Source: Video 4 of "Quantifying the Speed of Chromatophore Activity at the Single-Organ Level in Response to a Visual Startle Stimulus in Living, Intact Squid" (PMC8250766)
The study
The authors film the skin of living, unrestrained adult squid (Doryteuthis pealeii, mantle length 12-15 cm) in a white tank, present light flashes as a startle stimulus, and track the surface area of single chromatophores (pigment organs opened by radial muscles) on the head/arms, mantle and fin.

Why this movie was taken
It is an example of one trial on the mantle, as the opening title card indicates. It is a single-panel, close-up colour video without added stain; the pigment is the chromatophores' own. Each flash lasts about 100 µs, from a unit 50 cm above the animal, at an intensity chosen to minimise jetting; flashes came 10 s apart. The flash hides the animal for about two recorded frames. Recording was at 60 frames per second (16.67 ms per frame); the playback speed, the time of the flash within the file and the scale are not stated.

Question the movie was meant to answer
Does the surface area of individual mantle chromatophores change around a light flash and, if so, in which direction, how soon and for how long?

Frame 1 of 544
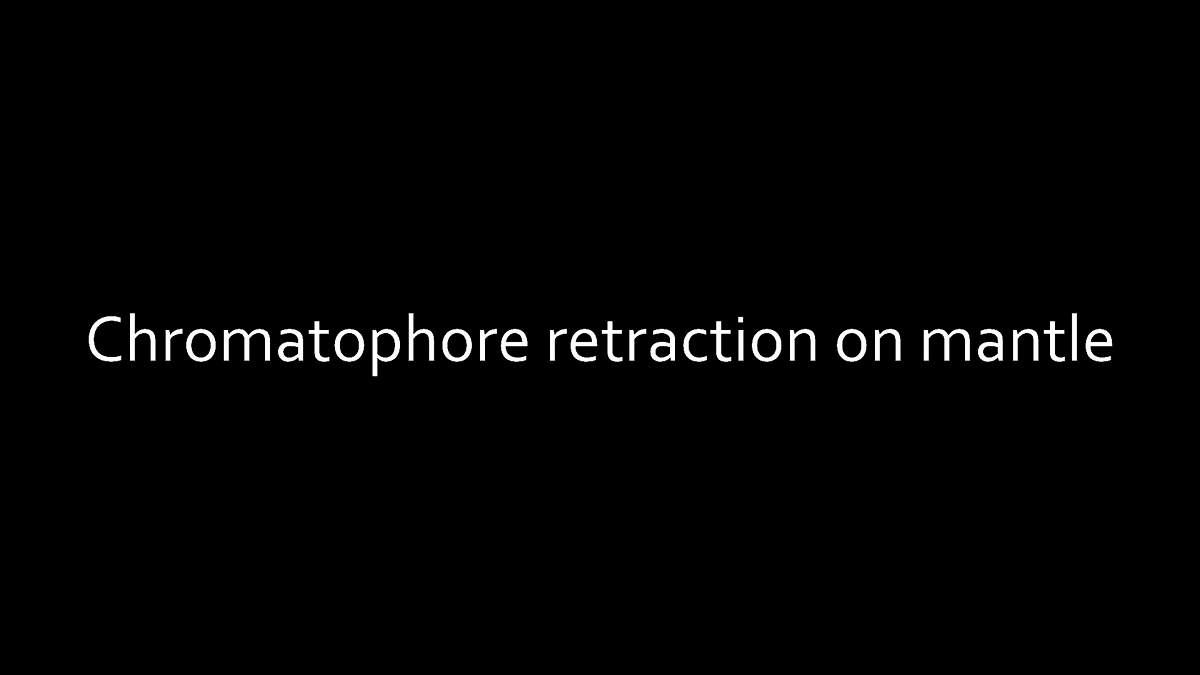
The squid's mantle skin carries thousands of chromatophores, each a small neuromuscular organ: an elastic sac of pigment inside a single cell, ringed by radial muscle fibres, with associated nerve and glial cells. From other work on squid, motor neurons in the chromatophore lobes of the brain send axons directly to these muscles and release mainly glutamate. The muscles contract and pull the sac into a broad, thin disc that darkens the skin; when they relax, the stretched sac recoils and the pigment shrinks to a dot. Because no hormone step intervenes, pigment area is a fast readout of motor drive, although the muscle's own tone also contributes.

The experiment probes the path from eye to brain to skin. A flash too brief to track should act as a visual startle, and the area of single organs will show whether the drive rises or falls, after what delay, and for how long.

No skin is visible yet, so the chromatophores' resting state is unknown. The title card announces "retraction", which leads us to expect that organs begin at least partly expanded and then lose muscle tension, paling the mantle. That remains the authors' label until the pigment itself is seen to shrink.

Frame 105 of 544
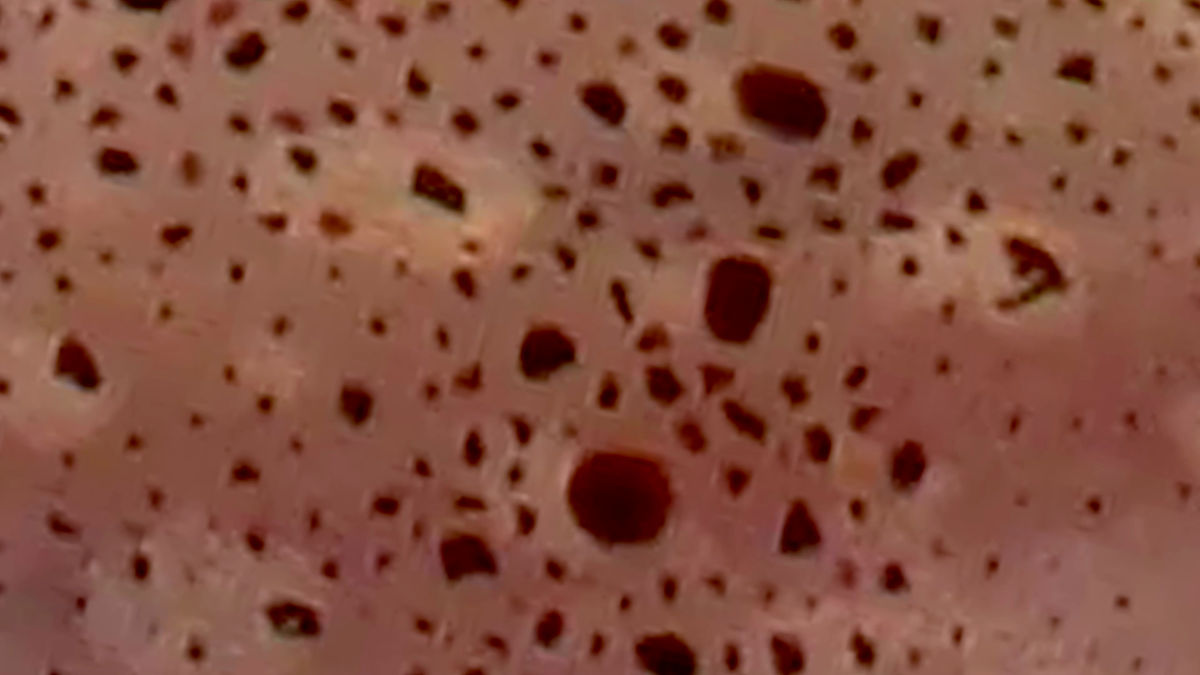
The mantle chromatophores are in a mixed state just after the flash. A few organs are broad, dark discs with smooth or bluntly angular rims, so their radial muscles are probably holding the sacs open. Most of their neighbours are small dots, ovals or wedges. The elongated and wedge-shaped ones may have muscles pulling unequally around the sac, though skin curvature could also contribute.

The flash is the overexposed image in frames 101-104, and it does not hide the larger organs: their pale outlines match those in frame 105 in place and nearly in size. The big discs were therefore already expanded when the flash fired, and they have not visibly responded one image later. That is expected if the signal must pass from eye through brain to skin muscle.

Size alone does not report motor drive. From other work on this species, brown, red and yellow chromatophores differ in size, and older organs are generally larger. Some small organs look redder and less dense than the big brown ones, which fits a mix of types or thinner pigment. No earlier skin is shown, so how steady this state was before the flash is unknown.

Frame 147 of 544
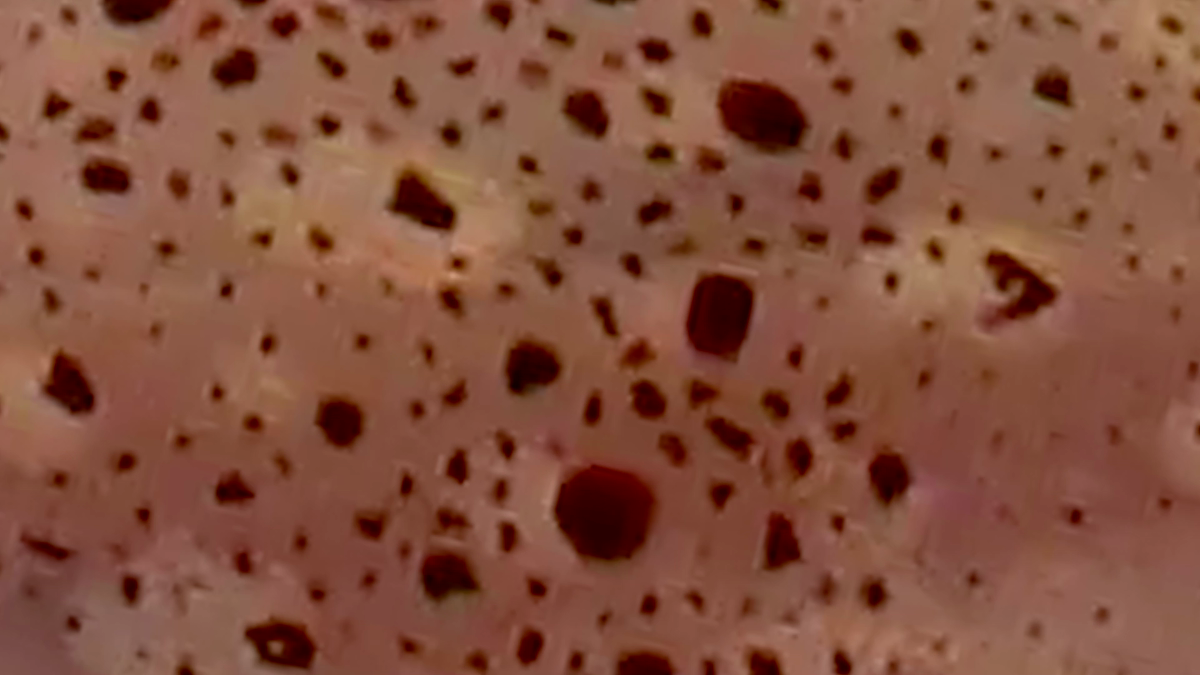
The mantle chromatophores retract together after the flash and then reopen, so the retraction promised by the title is now visible. Loss begins at frame 109, in only some organs, spreads by frame 117 and is deepest at frames 121-124. By then the biggest disc has lost 36% of its area, the middle disc 42%, the organ left of centre 67%, and about 115 tracked organs 38% of their summed area. Spacing between organs changes by 1% or less, which rules out zoom or stretching skin. The radial muscles have probably lost tension, letting the elastic sacs recoil; a shared fall in motor drive would explain why so many organs shrink at once.

The biggest disc never collapses to a dot, and it reopens from frame 125. By frame 145 it is back to 96% of its starting area and the summed area has fully returned. Recovery is uneven: some smaller organs end much broader than before and others stay reduced, which suggests that drive or muscle tone differs between organs.

Each image is held for four frames. If each is one recorded frame, the low point comes about 80 ms after the flash. Startle is plausible, but chance timing cannot be excluded in a single trial.

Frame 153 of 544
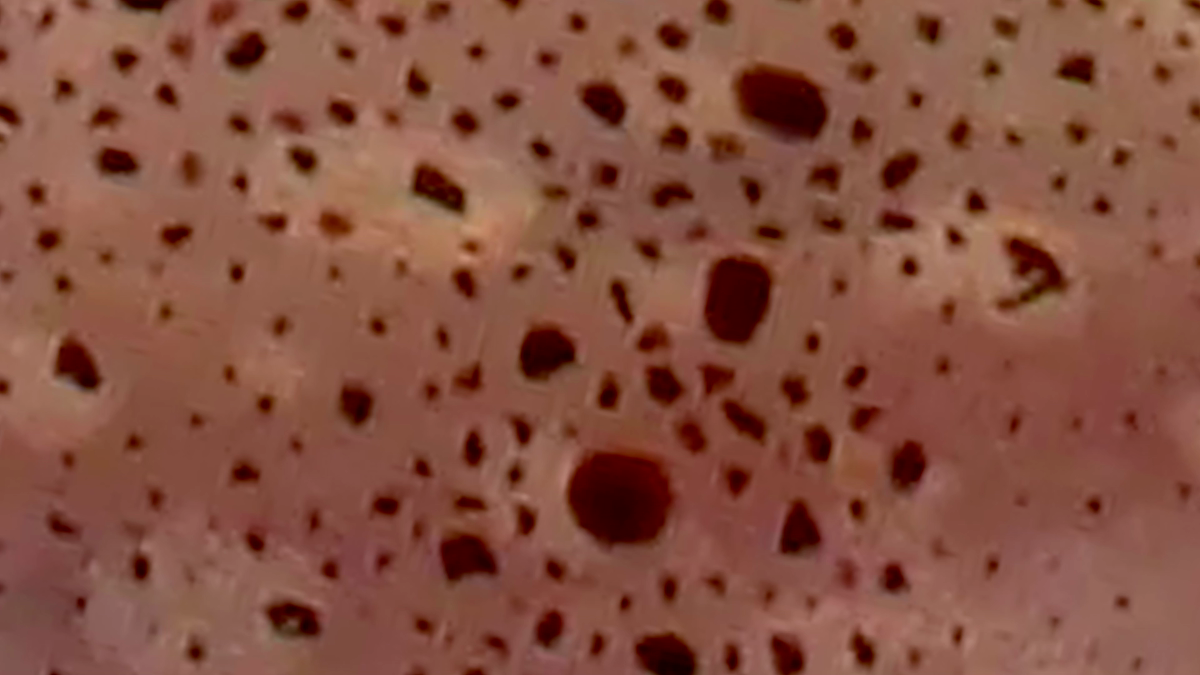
The chromatophores do not hold a plateau here: the flash image appears again at frames 149-152, and the skin that follows is identical to that of frame 105. No squid could restore every organ so exactly, so the movie has returned to the start of the same clip, and the abrupt changes across the flash are a jump back in time.

That jump sets the end of the response beside its beginning. The biggest, middle and upper discs have nearly the same area at both, so their radial muscles had regained about their starting tension. Several mid-sized organs had not simply recovered but overshot: the round organ farther left ends with nearly twice its starting area, the wedge in the pale patch with 60% more, and the hollow-looking organ at lower left with twice as much. Spacing between organs is almost equal at both times, so nearer or stretched skin does not explain this. Their motor drive may have rebounded above its earlier level, or an expansion may have begun in some motor units while others were only recovering.

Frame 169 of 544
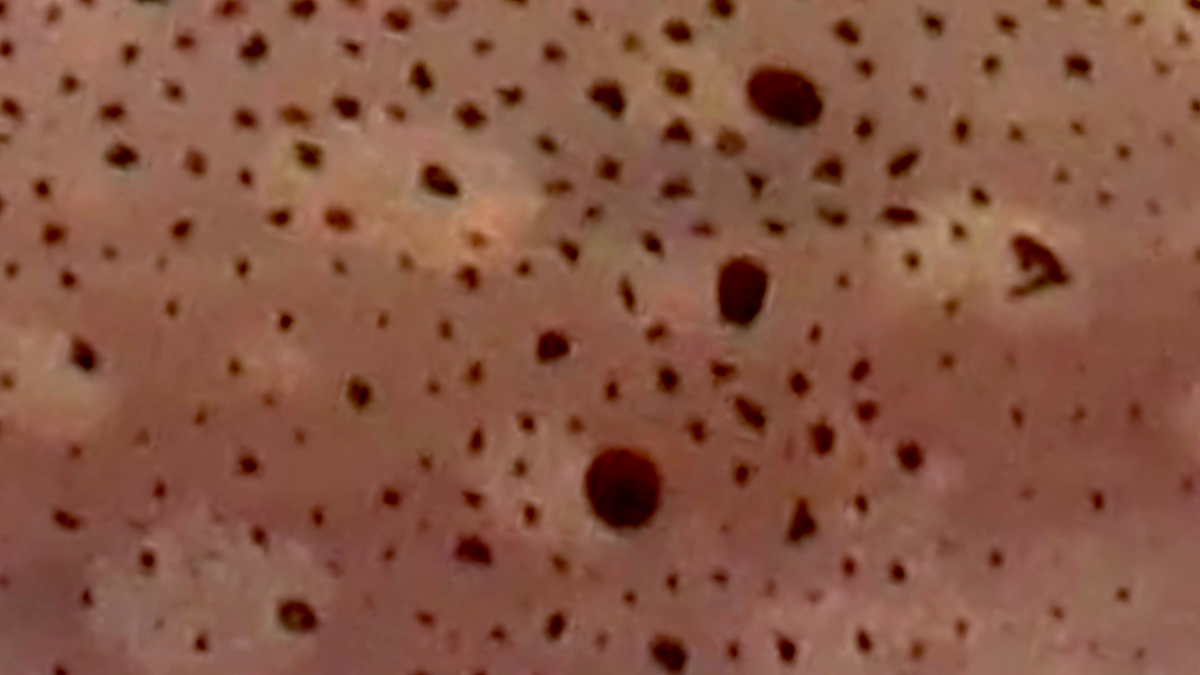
The chromatophores retract together in a second showing of the same clip, as radial-muscle tension probably falls and the elastic sacs recoil. Because the images are identical to those of the first showing, this adds no second response, but it allows the order of organs to be read again.

The organs do not all start at once. At frame 157 the round organ to the right of the biggest disc has already lost about 30% of its area, while the round organ farther left and the wedge in the pale patch are still 13-19% broader than at frame 153. The general loss is fastest into frame 165, where the middle and upper discs reach about their lowest area; the biggest disc and most mid-sized organs are lowest at frame 169. By then the biggest disc is down 36%, the middle 42% and the organ left of centre 67%, while spacing between organs holds. Separate motor units relaxing a few tens of milliseconds apart could produce this order.

The biggest disc loses 27% of its width but only 13% of its height. Muscles pulling along one axis may slacken more, since recoil from even tension should shrink the disc equally all round.

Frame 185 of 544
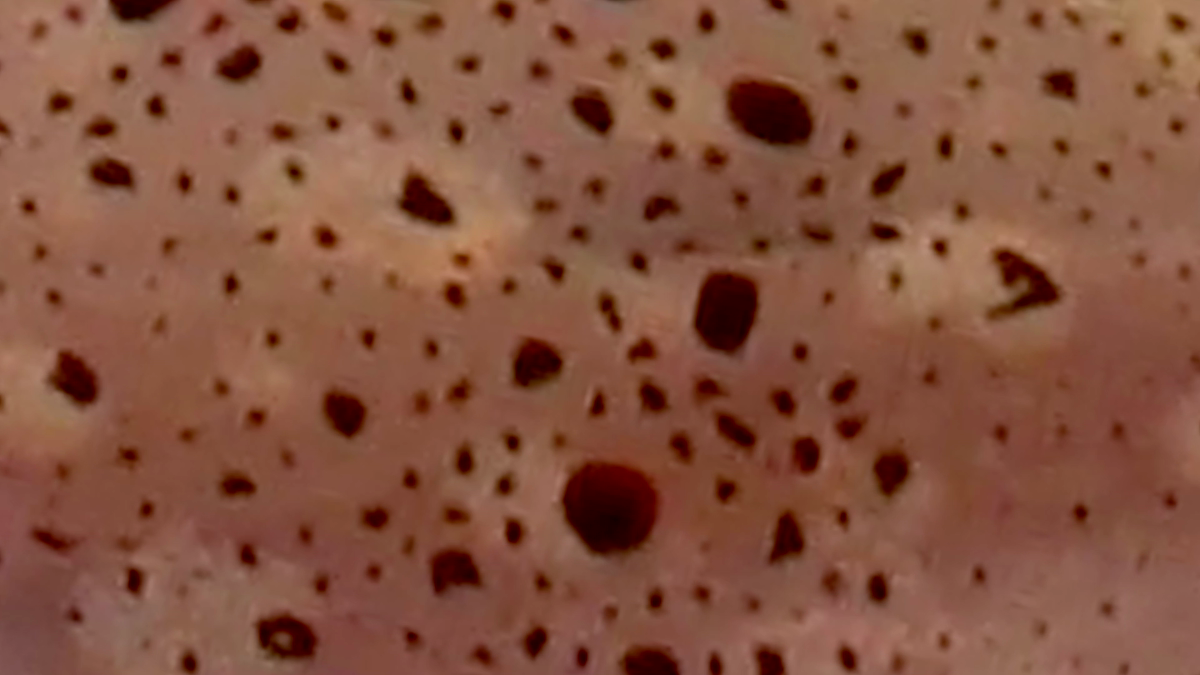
The larger chromatophores are reopening after the low point at frames 169-172. Their radial muscles are probably pulling again: from frame 169 to 185 the biggest disc gains about 40% in area, the organ left of centre more than doubles, and the round organ farther left nearly quadruples from its small low point. Spacing between organs barely changes. Growth shows at frame 173 and continues through every new image to frame 185.

The reopening is selective. Many small organs in the upper skin stay as dots or shrink a little further, typically until about frame 181, while larger neighbours spread. A uniform return of drive would not readily explain this. In other squid work, motor neurons often serve chromatophores of one colour class, with fields that interleave; separate motor units may be recovering at different times here, but differences in muscle tone could contribute. The smallest organs are also those most easily blurred by compression, so their lag is less certain than the growth of the discs.

This is the same recovery shown earlier, so it cannot tell whether the order would hold in another response.

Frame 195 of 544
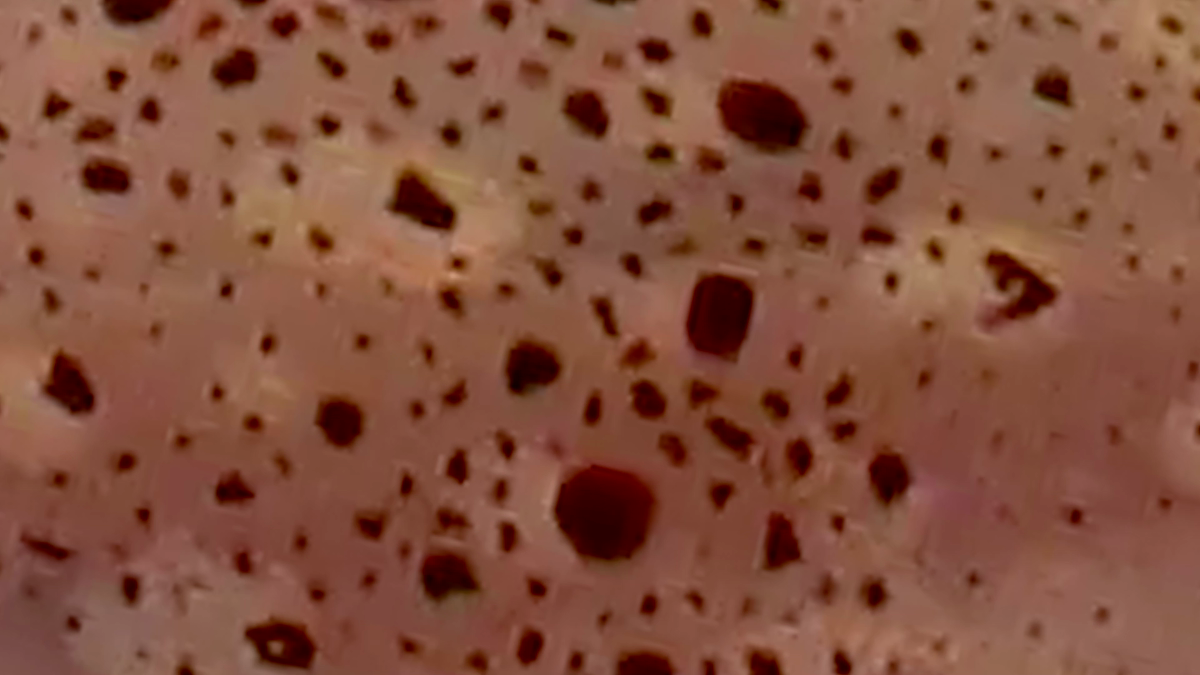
The mantle chromatophores are still reopening, but more slowly. The biggest disc gains 8% in area and the middle disc 12%, while the organ left of centre adds about a quarter; spacing between organs holds. Nearly all of this comes in the new image at frame 189, with little change in the discs at frame 193. Their radial muscles are probably nearing a new balance with the elastic sacs, where further pull yields little extra area.

Some mid-sized organs have not levelled off. The round organ to the right of the biggest disc, among the first to retract, adds about 45% and keeps growing at frame 193, passing its area in the first clear image after the flash. Early loss and late regrowth in the same organ suggest that its motor drive was interrupted for longer than that of its neighbours.

Several smaller organs in the upper skin also look broader, some with thin, reddish pigment as expected of a spread sac. Part of their apparent gain coincides with an abrupt change in image sharpness at frame 193, so its size and timing are uncertain.

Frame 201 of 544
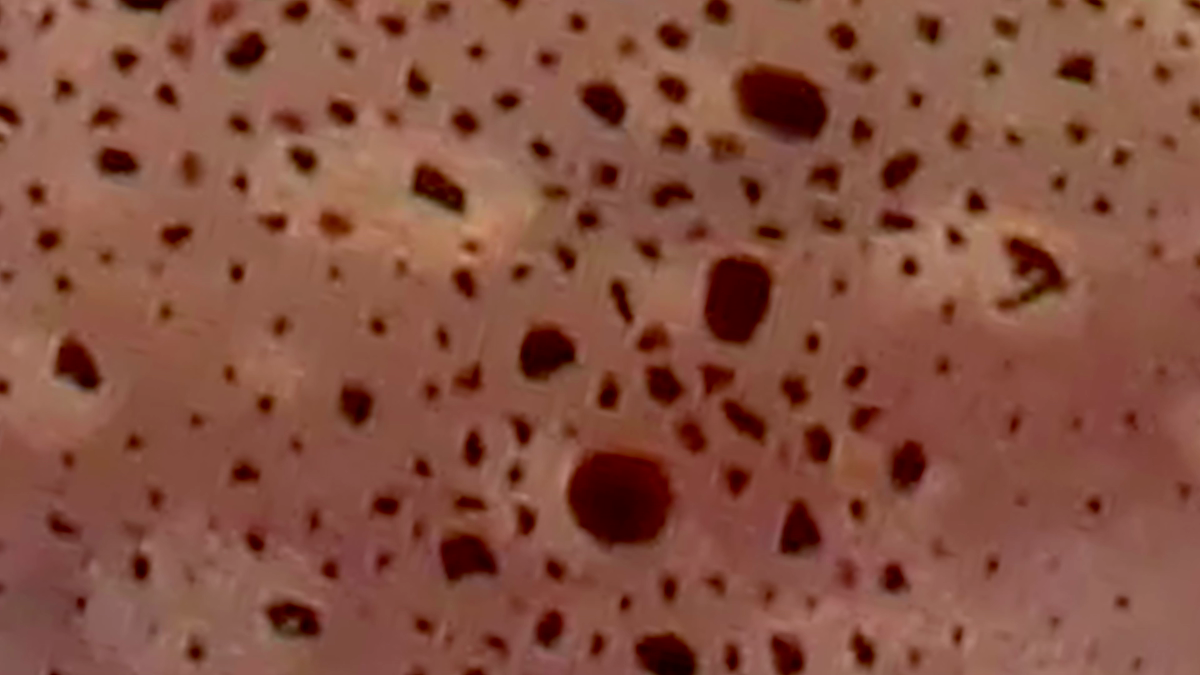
The mantle chromatophores return to their state just after the flash because the clip starts again: the flash image fills frames 197-200, and frame 201 repeats frame 153 exactly. The smaller areas of the round organ farther left and of the wedge in the pale patch are therefore their starting sizes, with no organ yielding here.

This restart bounds the delay from below. The larger organs show through the overexposed flash image as pale shapes, and the big discs have about the same area there as in the next clear image. One image after the flash, then, the muscles are still holding the sacs open. That silence is what a reflex through the brain requires, because light must be converted in the retina, processed in the visual centres and relayed through the chromatophore lobes before motor axons in the skin change their firing and muscle tension falls. A direct mechanical or optical effect of the flash on the skin would more probably appear at once. The delay alone does not identify the route, since light-sensitive molecules also occur in the skin of this species in other work (PMC4564192).

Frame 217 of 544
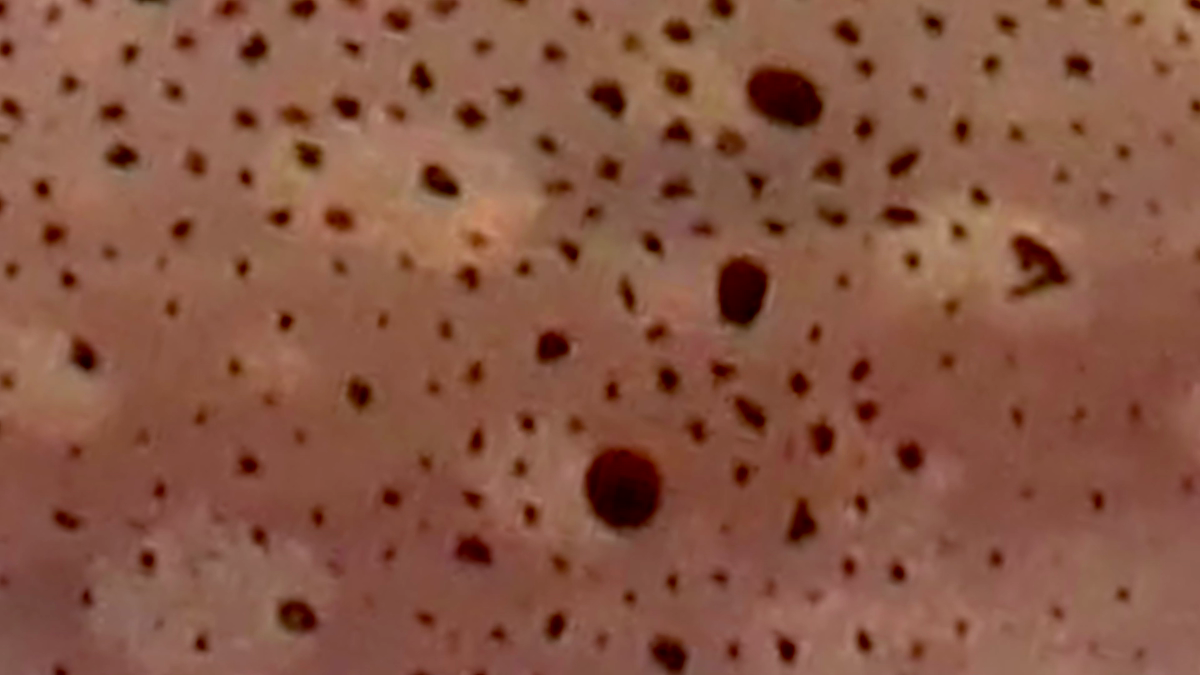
The mantle chromatophores retract together as the clip is shown for the third time. As radial-muscle tension probably drops, the elastic sacs recoil: the biggest disc loses 36% of its area, the middle disc 42% and the organ left of centre 67%, and many neighbours shrink toward dots while spacing between organs holds.

The loss depends on the organ. Mid-sized organs typically lose about half their area, proportionally more than the biggest and upper discs. Either their drive falls further, or the largest sacs keep more residual muscle tension. Small organs lose less on average, and in the upper skin about a quarter of those large enough to track change by no more than a tenth, several of them reddish. Such organs may belong to other motor units or may already have been near rest, where relaxing muscle leaves nothing to recoil.

Shrinkage is stepped because each image is held for four frames, so the steps are not pulses of muscle activity. The match with the earlier showings comes from replay and says nothing about rhythm in motor drive.

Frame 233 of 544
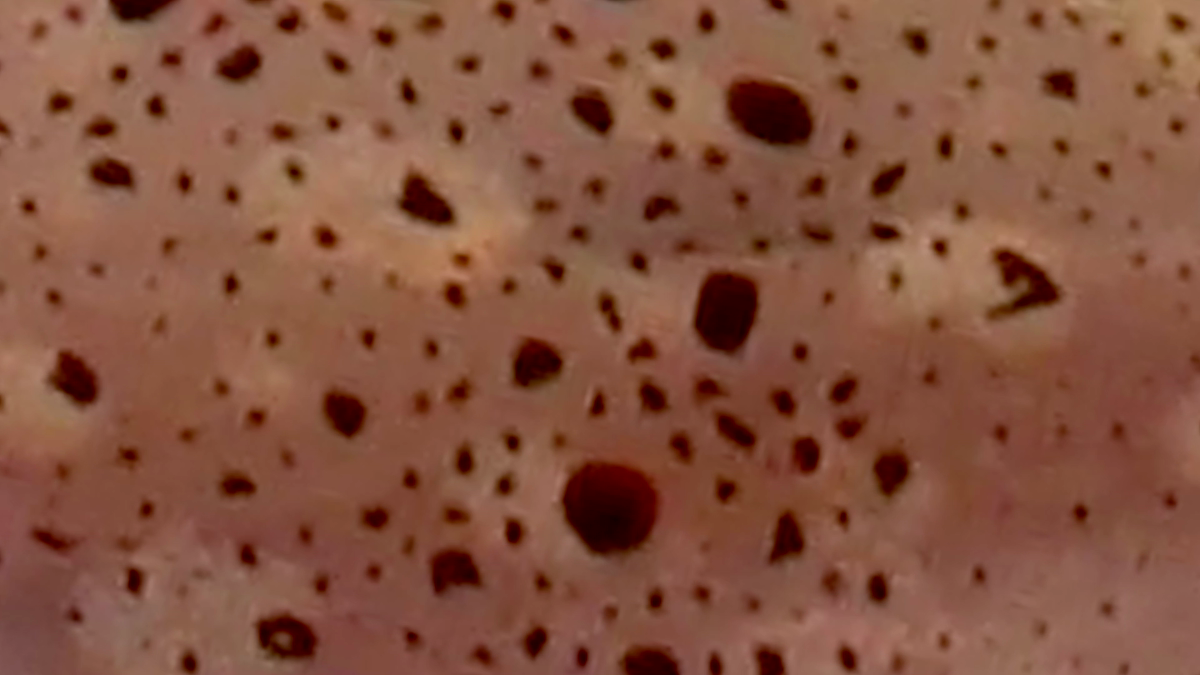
The larger mantle chromatophores are reopening after the low point at frame 217. Their radial muscles are probably pulling harder again: the biggest disc gains 40% in area and the middle disc over 50%, while the organ left of centre and the wedge in the pale patch more than double and the round organ farther left nearly quadruples. Spacing between organs holds. Growth shows from frame 221 and continues to the end of the interval, in steps that come from repeated frames.

Recovery is slower than loss. The middle disc went from broad to its smallest in three new images, yet four images of regrowth leave it about a tenth short. Recoil is driven by stored elastic strain that is greatest when the sac is open, whereas reopening needs muscle to work against rising elastic resistance. A gradual return of motor drive would give the same asymmetry.

Many small organs in the upper skin shrink further while larger neighbours among them spread. This is the same footage as before, so their lag is still one observation; separate motor units or late recovery of one class remain possible, with blur a caution for the smallest dots.

